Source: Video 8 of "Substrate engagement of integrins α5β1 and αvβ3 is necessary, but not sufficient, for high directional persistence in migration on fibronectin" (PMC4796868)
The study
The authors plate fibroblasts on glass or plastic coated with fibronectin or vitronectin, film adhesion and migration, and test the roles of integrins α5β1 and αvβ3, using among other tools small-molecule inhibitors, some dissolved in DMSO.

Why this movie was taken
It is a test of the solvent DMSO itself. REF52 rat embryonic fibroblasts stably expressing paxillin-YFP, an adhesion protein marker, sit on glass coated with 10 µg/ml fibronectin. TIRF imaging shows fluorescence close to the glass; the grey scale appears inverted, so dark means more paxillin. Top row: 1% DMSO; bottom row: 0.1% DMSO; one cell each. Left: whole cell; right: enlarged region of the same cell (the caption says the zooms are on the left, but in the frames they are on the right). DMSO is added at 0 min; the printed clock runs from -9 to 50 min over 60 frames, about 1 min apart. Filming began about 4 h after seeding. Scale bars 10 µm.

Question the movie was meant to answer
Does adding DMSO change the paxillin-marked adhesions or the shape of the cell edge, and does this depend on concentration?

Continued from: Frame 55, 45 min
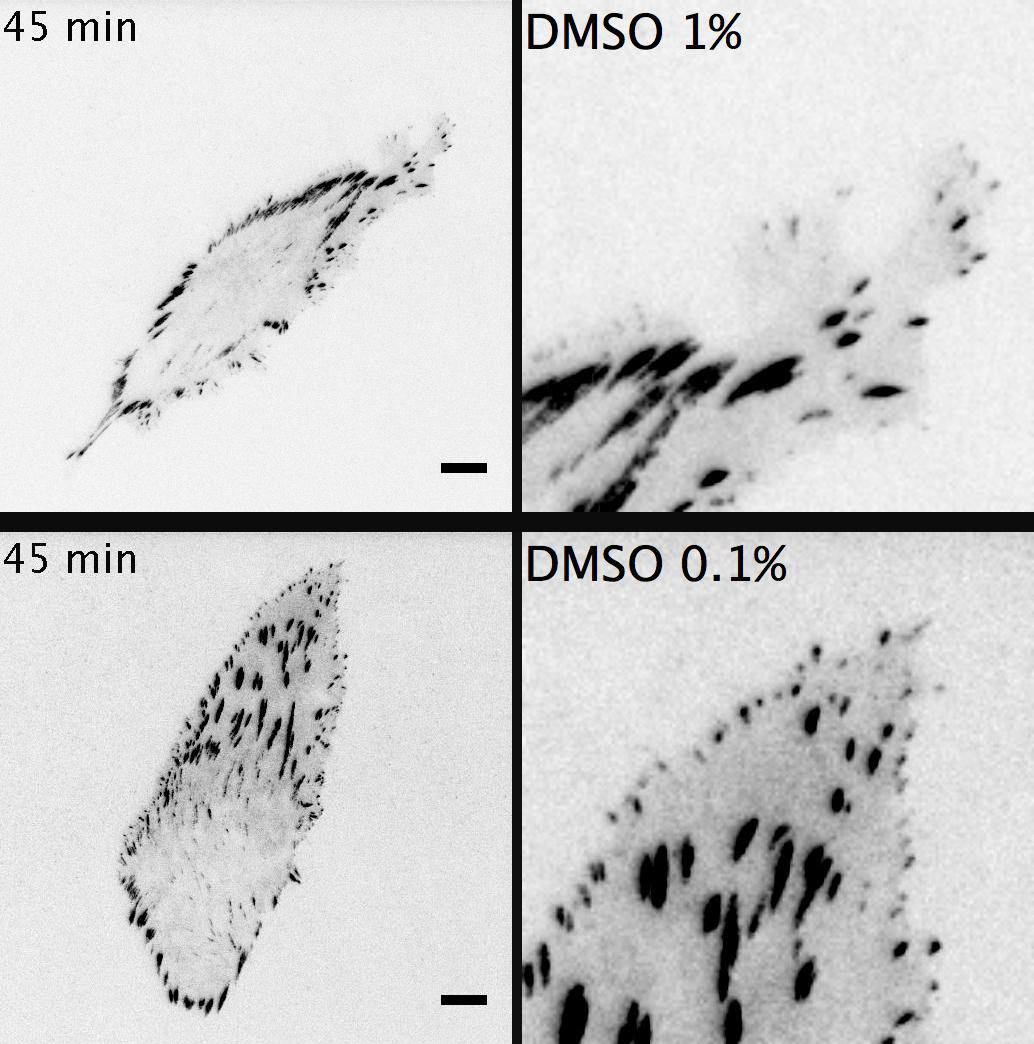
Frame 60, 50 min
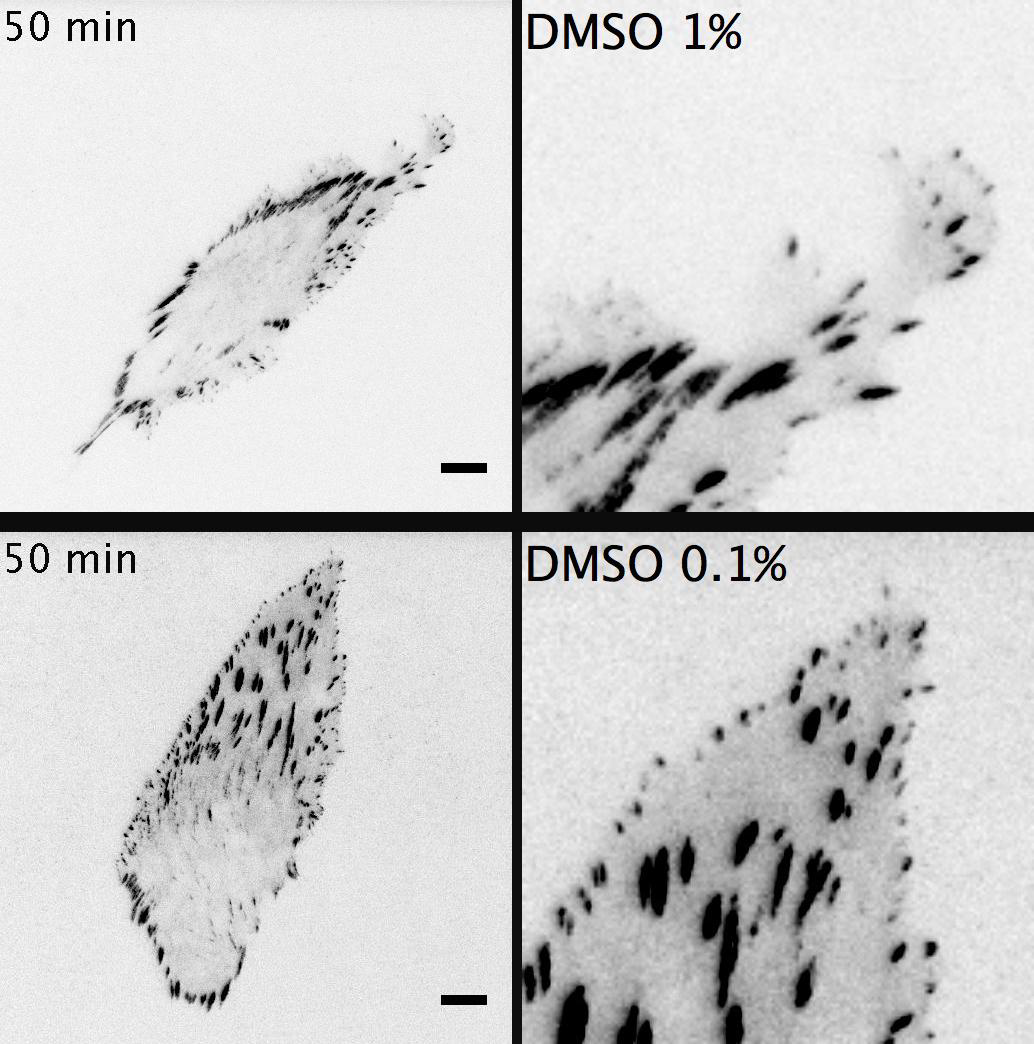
The 1% fibroblast is resolving its split front in favour of the better-anchored lobe. The lobe with few dots withdraws from about 46 min, leaving a compact adhesion near its former tip. The outer lobe persists, broadens from about 48 min into a rounded head and gains paxillin dots at its rim, supporting the idea that new adhesions stabilise it. Behind it, the edge pulls in between anchors and neck adhesions elongate into narrow streaks, probably under tension. A haze with small dots spreads along one flank while the tail tip retracts about 2–3 µm.

The 0.1% fibroblast advances little at its tip. Dots fill and strengthen the adjacent shoulder, plaques behind hold, and the rear draws in slightly.

For these two cells, 1% DMSO causes rapid but largely reversible edge collapse and loss of small adhesions, although the original fan is not restored; 0.1% causes no clear change beyond baseline. Osmotic stress remains a plausible but untested cause.

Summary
REF52 fibroblasts move by pushing out an actin-driven lamellipodium, building small integrin-paxillin adhesions beneath it, then probably enlarging some under actomyosin tension. Both cells did this before DMSO (-9 to -1 min), although the 1% cell's fan was already narrowing.

From 0 to 2 min the 1% cell lost its fan and rim adhesions; by 5 min its footprint had shrunk about 20%. Paxillin signal in its adhesions fell about 40% by 4 min, then rebounded by roughly half by 9–10 min as large adhesions refilled. Contraction continued as tip and tail adhesions slipped inward. Protrusion flickered from 7 min, restarted faintly at 12–13 min and was clear by 21 min. Lasting paxillin dots followed from 23 min and some matured into plaques by 37 min. The new front then split, and the better-anchored lobe persisted to 50 min.

The 0.1% cell kept its protrusion-adhesion cycle throughout. Its tip advanced roughly 12 µm past plaques that largely stayed in place, mostly after 27 min, and its neck doubled in width until the cell was wedge-shaped.

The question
In these two cells, yes: 1% DMSO changes both adhesions and edge shape, while 0.1% causes no clear change beyond baseline. The 1% effect is fast (0–5 min), removes small adhesions, dims and realigns many larger ones, and makes the edge concave. Protrusion and adhesion assembly largely return by 37–50 min, when the footprint is about 90% of its starting size, though the original fan does not return. The 0.1% cell loses no small adhesions; its large-adhesion area dips about 5% by 5 min and returns by about 11 min, but the stage shifts then, so this is not safely a DMSO effect. The authors describe a weaker effect at lower concentrations. An undisturbed fibronectin cell in their Video 5 also keeps a dotted fan and widens its neck over an hour.

The movie answers only partly. The timing and contrast are clear, but there is one cell per dose, a changing baseline and no solvent-free addition. It cannot exclude subtle effects at 0.1% or locate the threshold.

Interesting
1. The 1% cell recovers without any indicated washout, in two steps. Osmotic exchange with DMSO takes a few minutes in suspended cells [PMC6952789], which fits the onset and the paxillin rebound (moderate confidence) but is too quick for the later return of protrusion, so slower cytoskeletal adaptation is likely. Measure cell volume and compare equal osmolarities of DMSO and sorbitol, which enters poorly; pre-equilibrated DMSO added isosmotically would isolate chemical effects.

2. Protrusion returns about 10 min before lasting paxillin dots. Integrin activation or adhesion nucleation may recover more slowly than actin assembly, or the new lamellipodium may contact the glass loosely. The lag is clear in this cell; its cause is uncertain. Image actin, talin and paxillin together, with interference reflection to measure contact.

3. Small adhesions vanish while large ones survive, dim, slip and later thicken. Blocking actin assembly with cytochalasin D also removes small paxillin adhesions within about 2 min and spares mature ones [PMC2535565], so a stop in lamellipodial actin flow is a good candidate (moderate confidence), with tension sustaining the rest. The dimming was not part of that response. Combine actin imaging, traction microscopy and paxillin photobleaching with myosin inhibition, using matched solvent controls.

